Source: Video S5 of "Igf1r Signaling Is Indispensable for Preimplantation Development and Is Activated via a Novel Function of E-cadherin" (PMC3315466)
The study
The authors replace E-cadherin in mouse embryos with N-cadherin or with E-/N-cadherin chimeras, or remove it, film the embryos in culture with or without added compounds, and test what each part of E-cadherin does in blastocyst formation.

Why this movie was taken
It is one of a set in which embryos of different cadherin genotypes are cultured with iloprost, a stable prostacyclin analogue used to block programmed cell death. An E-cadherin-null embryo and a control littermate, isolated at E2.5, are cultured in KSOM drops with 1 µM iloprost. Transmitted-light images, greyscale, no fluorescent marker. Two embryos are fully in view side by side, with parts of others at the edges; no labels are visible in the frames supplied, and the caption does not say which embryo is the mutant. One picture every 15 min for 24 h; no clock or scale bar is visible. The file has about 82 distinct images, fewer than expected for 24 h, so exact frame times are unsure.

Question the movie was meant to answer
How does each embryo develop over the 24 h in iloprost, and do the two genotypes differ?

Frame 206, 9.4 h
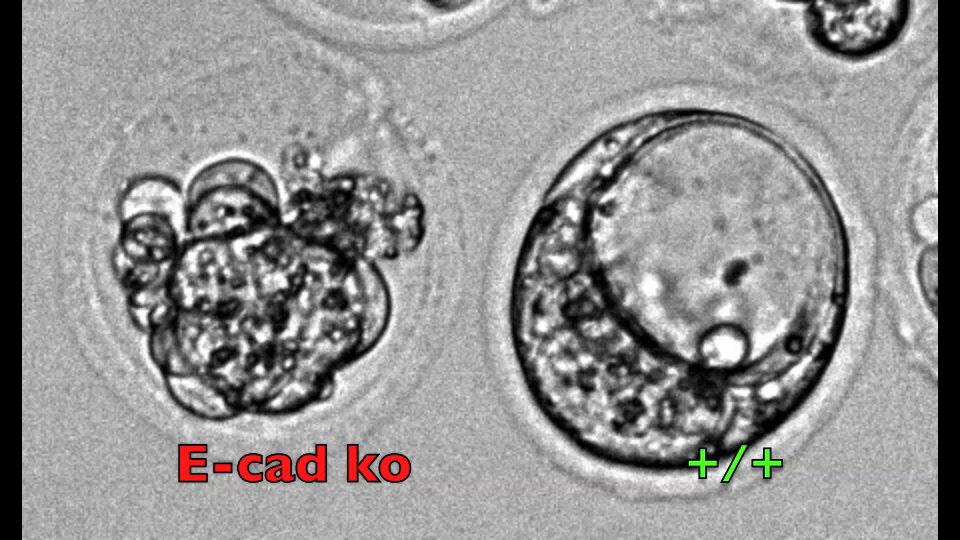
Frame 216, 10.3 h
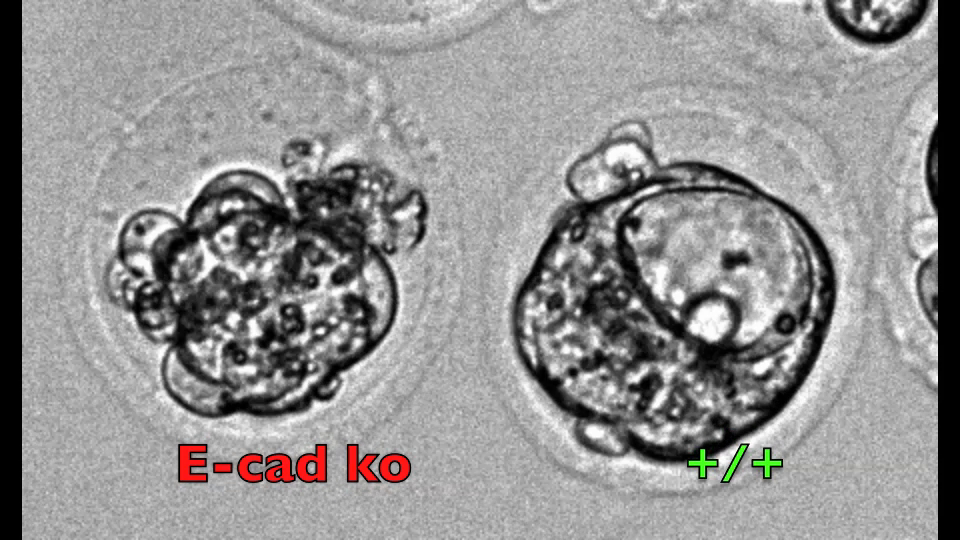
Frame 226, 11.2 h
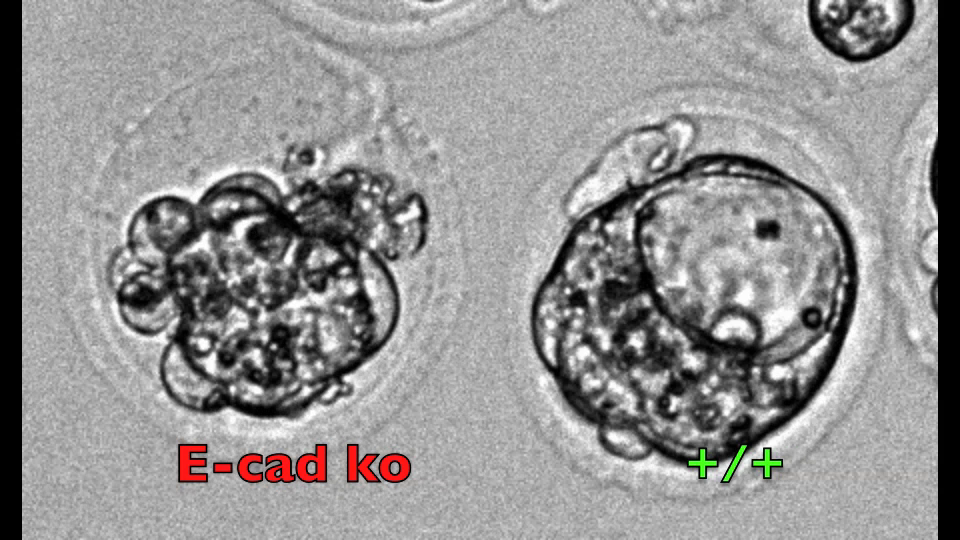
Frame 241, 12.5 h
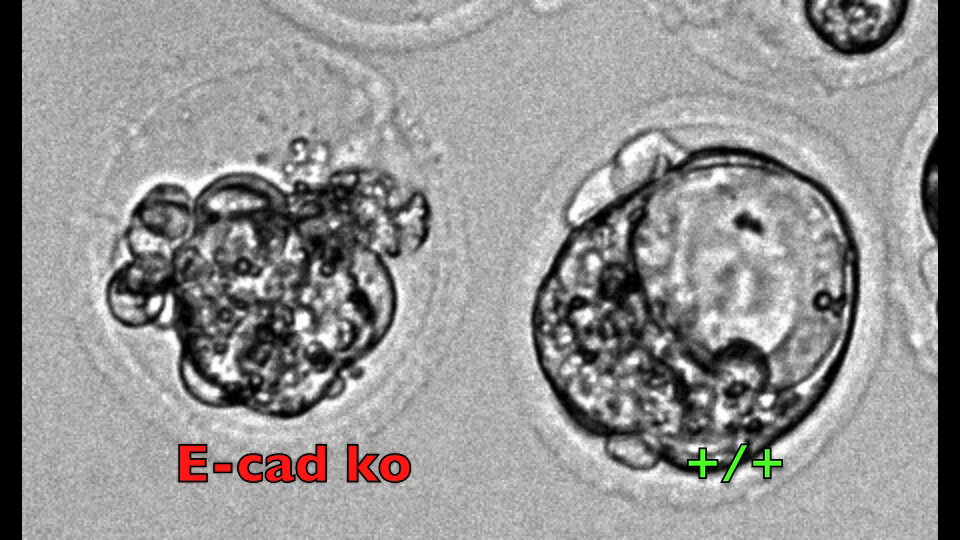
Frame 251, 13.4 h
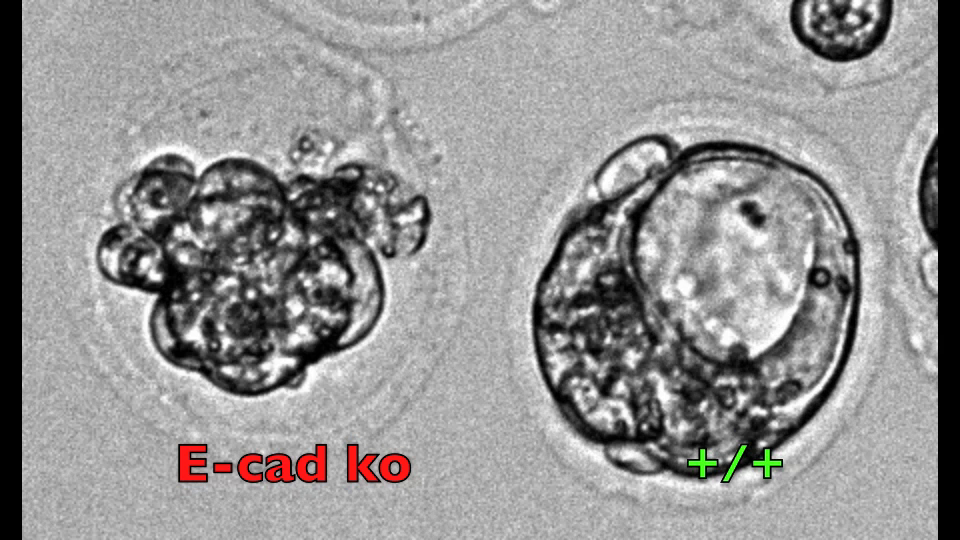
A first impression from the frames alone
The inner cells and a rimmed droplet in the wall move apart, so the wall between them lengthens and the embryo is not simply turning. Frames: at 9.4 h the cell crescent reaches round to the side of the cavity, with a small dark-rimmed droplet in the wall just beyond its end. From 10.3 h the droplet climbs along the wall, step by step, away from the inner cells. The near end of the crescent withdraws the other way towards the embryo's base, while its far end stays about where it was. The two marks move round the outline in opposite senses, which rigid rotation in the image plane cannot produce. The stretch that opens is where the wall thickened, split into two lenses and then flattened (13.4-17.0 h). Established: polar trophectoderm cells are known to supply mural trophectoderm in mouse blastocysts. Inference: this wall sector grew by local stretching, by cells flowing out of the polar region, or by a division, and so remodelling was asymmetric after the collapse. The notes describe the lenses but not this displacement.

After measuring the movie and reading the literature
Edge cell with droplet divides into blastocyst wall
In one wild-type embryo, a cell at the edge of the inner cell clump that seems to carry a visible droplet appears to join the thin outer wall after the cavity refills, dividing in two on the way, while the clump's edge draws back on that side only; this looks like ordinary blastocyst growth rather than a new behaviour.

Tests missing first: this is one embryo in one focal plane, without membrane or lineage marker, so the layer and identity of the cell, and the cause, are untested. The exact event was seen in none of the five other movies opened.

Within those limits, the embryo did reshape unevenly after its cavity collapsed and refilled, but the event is better read as an edge cell dividing into the wall than as wall lengthening between two fixed marks.

The file holds about 54 distinct images, one per five frames, so hours are uncertain and I use frame numbers. I fitted the embryo outline in each, unrolled the wall and followed the rimmed droplet in all 43 images from 156 to 366. Its angle goes from -26 degrees at 206 to +32 at 366. About 20 of these degrees appear in the single collapse interval and largely reflect the shift of the embryo's centre; after 251 the rise is about 19 degrees, with backward steps. The crescent's droplet-side edge withdraws from about -10 to -40 degrees at a fixed depth; the far edge stays near 90-104, read by eye after the collapse because the automatic finder fails there. In-plane rotation alone is excluded, as the first reader said.

The droplet is not a wall ruler. It starts at 0.60 of the radius, well inside the outline, and reaches 0.98 only at the end. It also overtakes a small mark in the outer wall, if that mark is the same throughout, as seems probable. Close-ups suggest why: the droplet sits in a smooth tongue-shaped cell on the cavity face of the crescent's edge. A ring taken as its nucleus is visible at 246 and not at 251; the cell rounds, is cleft at 266, and both halves flatten by about 291, the droplet in the half farther from the inner cells. The first reader's 'two lenses' are, by inference, daughters of one division. How much of the opened sector they supply, against stretch or inner-cell retreat, was not measured.

Both controls seen in profile (2 of 2, by eye) show the crescent narrowing and lens-like wall cells that flatten; in S9 a large edge cell also flattens into the wall. Other controls are mostly face-on.

A bright line outside the cell could mean an inner cell lying on the wall, but bare wall shows the same line. Tilt cannot be excluded as a contributor.

The source paper uses this movie only to show that the null is not rescued. Polar trophectoderm feeding the mural wall is established knowledge; the nearest paper opened, PMC7816124, cites Copp's work on it. I score this as one more example of a known kind.

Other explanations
1. Local passive stretch of an existing mural sector as the main cause (the first reader's first option): about 12%. For: R rises from 148 to 186 px, and stretch must contribute. Against: the droplet is not wall-fixed (r/R 0.60 to 0.98), it overtakes a wall mark (if the identity is right), and the lens cells occupy the gap. The first reader's other options, flow from the polar region and a division, are part of my explanation.
2. Out-of-plane tilt or roll as the main cause: about 15%, more as a contributor. For: late inner cells look diffuse, and out-of-focus bright spots appear low in the cavity. Against: the droplet and the outer mark stay in focus and the wall is a sharp double line through most of it. The needed 3D test cannot be run.
3. An inner (ICM-surface) cell moves over the inside of the wall and divides there: about 8%. For: the cell begins on the cavity face of the crescent with a bright line between it and the outer cells. Against: the same bright line lies inside bare wall, so it may be an optical halo; lenses in S1 and S9 look like ordinary wall divisions.
4. Droplet identity swap or outside debris: about 5%. Traceable in 43 of 43 images and inside the outline, but the ring score is weak at 311-346, where it meets a second granule.
5. Rigid in-plane rotation alone: excluded, since the far edge is fixed while the near edge and the droplet move oppositely.

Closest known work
Nearest opened: PMC7816124 (passages). It discusses the polar/mural boundary at implantation and cites Copp 1978/1979 on polar trophectoderm proliferation and fate. Same: polar versus mural trophectoderm. Differs: later stage (E4.5+), no tracking of an edge cell at cavity re-expansion. Copp 1979 itself was seen only as a reference; that polar cells supply mural wall is established knowledge, not tested here.
PMC6912163 (opened): lumen expansion and epiblast/primitive endoderm sorting; the passages do not cover wall-cell displacement.
PMC3088645 (opened): mechanical blastocyst model; the one passage returned is not on this event.
PMC6892278, PMC4034423, PMC13641924 (search openings only; not opened): live imaging of divisions and cell positioning in mouse embryos; related in kind.
What is left as new: one traced example in one embryo, not a new behaviour.

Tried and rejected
Rigid rotation alone (far edge fixed). Droplet swap (followed in 43 of 43 images, weak at 311-346). Droplet as a wall-fixed ruler (r/R changes; overtakes a wall mark), so no wall length is offered from it. Automatic crescent edge at 216-286 and far edge after 291 (finder fails). Dark-minimum droplet positions in a check (they lock onto the rim; replaced by the ring template of). Stage drift by phase correlation including the null embryo: unreliable late because the null changes shape. Texture map of the S9 control: no single clean edge on one side, and the outline fails in the last images, so S9 is used by eye only and gives no measured control for asymmetry.

